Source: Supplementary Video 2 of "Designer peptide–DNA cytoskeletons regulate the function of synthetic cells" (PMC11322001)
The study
The authors build an artificial cytoskeleton from self-assembling Fmoc-FF dipeptide filaments, some carrying short DNA strands whose pairing links filaments together. They vary the DNA crosslinker and test the structure and mechanics of the material in bulk and in cell-sized droplets.

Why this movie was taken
It is part of the tests of how temperature affects pre-assembled networks. There are no cells. The sample is A′, peptide filaments linked by a short linear 8-base-pair DNA duplex, already assembled into bundles in bulk solution. It was heated at 60 °C (above the duplex melting temperature) for 10 min, then placed on a room-temperature microscope stage and filmed while it cooled, up to 10 min after cooling began. Confocal fluorescence; the methods describe Nile red staining. The false colour appears to show intensity (dark blue low, yellow-white high). Scale bar 20 µm. Each recording lasts 30 s; the printed clock reads 00:00 in the first frame and 00:29 in the last. The file may join several recordings, with the clock restarting; this is unsure.

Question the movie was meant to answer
How do the bundles behave after heating and during cooling, and does this change with time?

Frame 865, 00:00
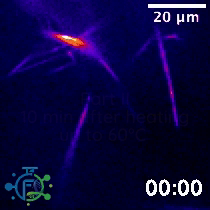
The system is a synthetic cytoskeleton. Fmoc-FF dipeptides stack through aromatic and hydrophobic contacts and hydrogen bonds into stiff filaments, and some peptides carry DNA strands that pair into 8-base-pair duplexes, tying neighbouring filaments into bundles. Nile red, according to the methods, brightens in hydrophobic surroundings, so the signal reports where peptide assemblies are concentrated rather than whether the DNA is paired. Heating to 60 °C should melt the short duplexes while perhaps sparing the peptide cores; cooling should allow re-pairing. The experiment therefore separates what the crosslinks contribute from what the peptide holds together on its own.

A fading title reads "Part II, 10 min after heating up to 60 °C", so the sample has probably cooled and strands could have re-paired. Two nearly straight rods roughly 30 µm long and a dense, bright cluster with thinner splayed arms are present. Their straightness suggests stiff bundles, and the dim end of the lower rod probably tilts out of focus. The first recording of the same file, titled "right after heating", already holds the same cluster and similar rods. The bundles were therefore not rebuilt during these ten minutes of cooling and most likely survived the heat, although no view from before heating confirms it. The longer rod and its short neighbour now lie several micrometres away and at new angles, so bundles could still rearrange between the recordings. One frame cannot show whether they still move.

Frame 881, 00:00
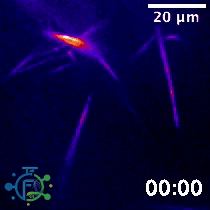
The bundles hold their arrangement over this interval, which lasts less than a second by the printed clock. Both long rods keep their position, angle and straightness to within about the frame-to-frame flicker, and the arms stay splayed from the dense cluster with no visible growth, shedding or sliding.

This stillness does not yet show that the DNA has re-paired. Even a free rod about 30 µm long in water would be expected to swing its ends by only around half a micrometre in a second, so heavy drag alone could explain it. Crosslinks, entanglement or adhesion to the glass could look the same.

With the title gone, one arm of the cluster can be seen continuing as a much fainter strand in nearly the same direction. It is probably a thinner part of the bundle or one running out of the focal plane rather than new assembly, since it was already faintly present.

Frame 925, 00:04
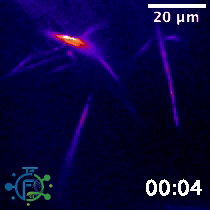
The bundles still hold their arrangement after about four seconds, which makes drag alone a weaker explanation for their stillness. A freely suspended rod of this length, about a micrometre thick in water, should by now have shifted its ends by roughly a micrometre through combined drift and rotation. Both long rods instead keep their ends and angles to within about the image's pixel size. The margin is small, so this only hints that something restrains them.

The two shorter bundles that meet the longer rod near its upper end also stay there, and the dense cluster keeps its splayed arms. Lasting contact would fit re-paired DNA links, but peptide stickiness, entanglement or adhesion to the glass would probably hold them just as well, and a projection cannot prove that they touch. The faint strand beyond the cluster varies in visibility without a steady trend, so I see no growth or disassembly.

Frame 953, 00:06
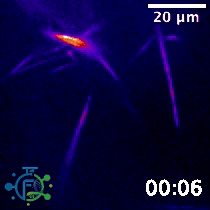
The assembly still behaves as a restrained structure, and its short bundles add to that case. The roughly 6 µm piece beside the top of the longer rod keeps its angle to within a degree or so over these two seconds. By my estimate, if free in water it would have rotated by about 20°, because rotational diffusion rises steeply as a rod shortens. The margin depends on the medium: in the authors' movie of DNA-free filaments, a free one about 5 µm long in sugar solution turns only about 5° in two seconds. Something may therefore hold the piece, unless the surroundings are more viscous than water or it is the visible part of a longer bundle running out of focus.

The holding force remains unidentified. Re-paired 8-base-pair duplexes, peptide stickiness and adhesion to the glass all remain possible. Signal between this short piece and the rod is faint and uneven, so direct attachment is not established. The thin bundle on the rod's other side and the fine arms of the cluster vary in visibility but keep their directions, which fits slight focus or intensity fluctuations rather than growth or loss. The long rods neither bend nor slide measurably.

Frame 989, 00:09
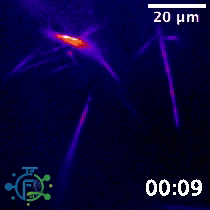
The bundles stay restrained for another three seconds or so, though not perfectly rigid: the upper end of the longer rod creeps sideways by about 0.1 µm and the rod turns by about a quarter of a degree, far less than a free rod should. The lower rod stays put, and the short piece beside the longer rod keeps its angle. The peptide assemblies neither lengthen nor dissolve measurably, so any cooling-driven reassembly is finished or too slow to see here.

The lower rod helps narrow down what holds it. It is dimmer and broader toward its far end, from about 1.3 µm wide near its sharp upper end to about 3 µm, as expected if it tilts out of the focal plane, and this gradient persists. A rod held at a steady tilt is probably not stuck flat to the glass along its whole length. It could be anchored at one end, or supported by other bundles or a surrounding mesh too fine or faint to resolve. Re-paired DNA could contribute to such a mesh, but so could peptide contacts alone, and this recording contains no unlinked control to separate them.

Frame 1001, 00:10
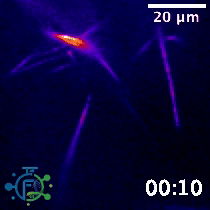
The bundles do not measurably move, grow or dissolve over this roughly one-second interval. Both long rods and the short piece beside the longer one keep their positions and angles, so the case for restraint stands, but so brief an interval adds little to it and nothing about whether DNA or peptide contacts do the holding.

The faint strand beyond the cluster's arm can now be traced several micrometres farther, but this is probably not filament extension. Peptide adding to a tip would have to lengthen the bundle by several micrometres within about a second, while no other bundle end advances. The fine arms on the cluster's opposite side also look slightly crisper, which favours a shared cause such as a small focus change or video compression. The strand's line supports the earlier reading that it is an existing thin or out-of-focus bundle, roughly continuing the arm.

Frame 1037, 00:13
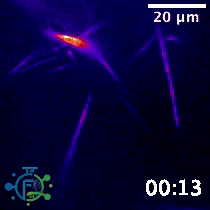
The bundles remain held in place over these three seconds, and the accumulated time now makes the long rods stronger evidence for restraint. Random displacement grows with the square root of time, so by my earlier estimate a free rod of this length in water should have shifted its ends by nearly 2 µm in 13 s. Instead the upper end of the longer rod has crept only about 0.25 µm since the clock started, turning less than half a degree, and the lower rod less than that. The short piece beside the longer rod has shifted about 0.3 µm and turned only a few degrees. Drag from water alone is therefore an increasingly poor explanation, although DNA pairing, peptide contacts, surface adhesion and a more viscous medium still cannot be told apart.

The faint strand beyond the cluster's arm fades and reappears along the same line within this interval. That reversibility further weakens filament growth as an explanation, since assembly would not be expected to undo and repeat itself within seconds. The thin bundle beside the longer rod looks somewhat clearer, without a measurable change in direction, probably through the same focus or intensity fluctuations.

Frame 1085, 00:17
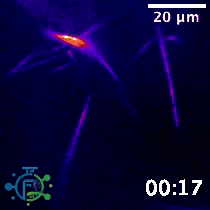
The bundles stay held in place for about four more seconds, with no lasting shift, turn, growth or loss. The short piece beside the longer rod changes slightly in outline at its outer end, and the faint strand beyond the cluster again varies in visibility along the same line, but neither change exceeds the flicker.

The bundles also do not drift together. A sample still cooling unevenly would probably set up slow convection and carry loose bundles along, so the fluid is probably close to still, the bundles are anchored against it, or both. Stillness at this late stage may therefore partly reflect a sample that has reached stage temperature, although quiet fluid alone would not stop the thermal motion expected of free rods.

The rods' continued straightness adds nothing about the DNA: bundles this thick should be too stiff for thermal forces to bend visibly, whether or not neighbouring bundles are linked.

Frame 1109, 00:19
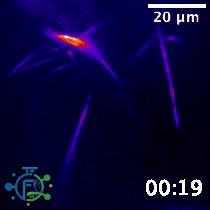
The bundles remain held in place for about two more seconds. Both long rods keep their ends and angles, and the cluster keeps its splayed arms. The short piece beside the longer rod and the faint strand beyond the cluster change only within the flicker, so I see no net assembly, loss or rearrangement.

This lasting stillness limits how DNA could be doing the holding. In other work, isolated duplexes of about this length often come apart within seconds or less at room temperature, depending on sequence and salt. Single links would therefore probably open and close during this recording, letting a bundle creep. If DNA holds these bundles, it probably does so through many duplexes in parallel, so that enough stay closed at any moment. Peptide contacts or adhesion to the glass would need no such turnover and explain the stillness equally well.

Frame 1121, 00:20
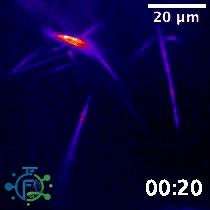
The bundles remain held in place over about one more second. Both long rods keep their ends and angles, the short piece beside the longer rod keeps its direction, and the cluster's arms stay splayed, so I see no net assembly, loss or rearrangement. An interval this short adds little to the case for restraint and does not separate re-paired DNA from peptide contacts or adhesion to the glass.

The faint strand beyond the cluster's arm can again be followed farther, but it dims and returns along the same line within the second. The thin bundle beside the longer rod and the outer end of the short piece also vary without a lasting change. This fits the earlier reading of existing thin or out-of-focus bundles near the detection limit, not peptide adding to their ends.

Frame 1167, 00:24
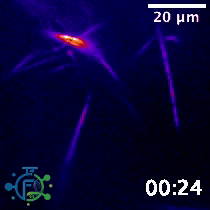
The bundles remain nearly held in place for about four more seconds, with no measurable growth or loss. By the earlier square-root scaling, a free long rod in water should have shifted its ends by roughly 2.5 µm since the clock started, yet the upper end of the longer rod has crept only about 0.4 µm, a turn of less than one degree, and the lower rod about half that distance. So slow and steady a creep looks more like a restrained structure relaxing, or slight focus drift on a tilted rod, than free thermal motion. The faint strand beyond the cluster still fades and returns along the same line.

The cluster's fine arms add a separate point. Two of them converge toward a shared outer end, and the gap between them neither closes nor widens measurably here. If strands on neighbouring bundles were still finding partners, close bundles might zip together from where they meet, but I see no such merging. Re-pairing may be finished, confined within bundles or too weak to bend such stiff arms, or the arms may lie at different depths. The near-stillness therefore suggests a settled or trapped arrangement, without showing whether DNA, peptide contacts or adhesion to the glass maintains it.

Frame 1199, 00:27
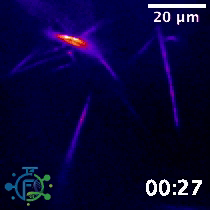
The bundles stay held in place for these three seconds as well: both long rods keep their ends and angles, the cluster keeps its splayed arms, and the faint strand beyond it varies in visibility only along its existing line. With nearly the whole recording elapsed, no bundle has visibly grown or dissolved, and none has crept more than about half a micrometre.

The diffuse haze beside the dense cluster also persists without sharpening into new bundles. Nile red is weakly fluorescent in water, so this haze probably comes from peptide, either bundles out of focus or a mesh too fine to resolve. It has dimmed by about 15% since the clock started, but the long rods and fine arms have dimmed by a similar amount, so a shared cause such as bleaching is more likely than consumption of the haze. If it were a pool of loose filaments still being gathered by re-pairing DNA, neighbouring bundles might thicken and brighten as it thinned, and they do not. A fine mesh could help restrain nearby bundles, but the haze does not visibly reach the long rods, so it does not explain their stillness.

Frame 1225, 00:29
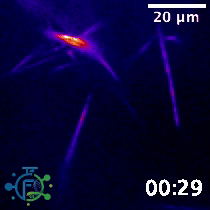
The bundles end the recording almost as they began it, held in place. Over these last two seconds both long rods keep their ends and angles, the cluster keeps its splayed arms, and the short piece and the faint strand vary only within the flicker. By the same scaling as before, a free long rod in water would typically have shifted its ends by nearly 3 µm in 29 s; the longer rod's upper end has crept about 0.4 µm and the rod has turned just under one degree, so restraint remains the best reading.

Late in cooling, then, the peptide assemblies are present and nearly at rest, with no visible growth or merging. They were looser earlier: in the recording made right after heating, the same rods turned by roughly 6 to 10° and their ends moved about 6 µm in the same time. The later arrest would fit duplexes re-forming below the melting temperature, but also bundles settling onto the glass, convection dying away or focus drift ending as the stage temperature evened out. Attributing it to DNA would need an unlinked peptide control treated the same way, or a direct readout of strand pairing, since Nile red does not report it.

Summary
Fmoc-FF peptides stack into filaments, and 8-base-pair DNA duplexes should link these into bundles. Heating to 60 °C should melt the duplexes but may spare the peptide cores; cooling should allow re-pairing. Nile red reports peptide assemblies, not DNA pairing.

The file joins two 30 s recordings of the same bundles. Right after heating, straight rods and a dense cluster with splayed arms are already present and move: the longer rod turns about 6°, the lower rod swings about 10° by roughly 00:20 and then partly back, and the short bundle beside the longer rod shifts about 4 µm and turns over 10°. Bundles stay straight throughout.

Ten minutes after heating the cluster persists, but the longer rod and its short neighbour have new positions and angles. From 00:00 to 00:29 they barely move. The longer rod's upper end creeps about 0.4 µm, turning just under one degree, and the cluster's bright core and fine arms shift by about half a micrometre, gradually. A free long rod in water should move nearly 3 µm. Signal falls by roughly 10–20% across bundles and haze, probably bleaching. The bundles are therefore probably restrained, by DNA, peptide contacts or glass adhesion.

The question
The movie answers what happens, not why. Bundles are mobile right after heating, with ends moving up to about 6 µm in 30 s, and nearly still ten minutes later, with shifts of about half a micrometre or less: roughly a tenfold drop. They are present in the first recording, so cooling did not rebuild them; most likely they survived 60 °C, though no view before heating confirms it. In the authors' droplet movies, filaments with and without DNA persist at 50 °C, so survival need not depend on the duplexes.

Re-pairing of duplexes fits the arrest, but so do fading convection, settling onto glass and the end of thermal focus drift. Neither recording has an unlinked control.

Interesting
First, right after heating, the bundles around the longer rod drift broadly the same way while the lower rod pivots and its upper end stays near one place. In the same period the longer rod's upper part fades as the cluster brightens, so flow, tilting and focus drift probably mix with thermal motion. Confidence in the motion is high, in its cause low. Fast z-stacks with glass-bound beads, comparing A′ with DNA-free FF, would separate these.

Second, bundles radiate from a dense core surrounded by haze. The core could be a nucleation site, or a place where finished bundles aggregated. I am confident of the arrangement, not its origin. Filming assembly from the start, with and without complementary DNA, would test this.

Third, two fine arms share an outer end. Right after heating the upper arm swings by about 8° about that end, yet ten minutes later the arms neither zip together nor part by more than about a quarter of a micrometre through 00:29. The junction may be a lasting link, or the arms may only overlap in projection. Confidence is low. A z-stack would show whether they touch; FRET-labelled DNA strands could then reveal pairing there, with non-complementary strands as a control.

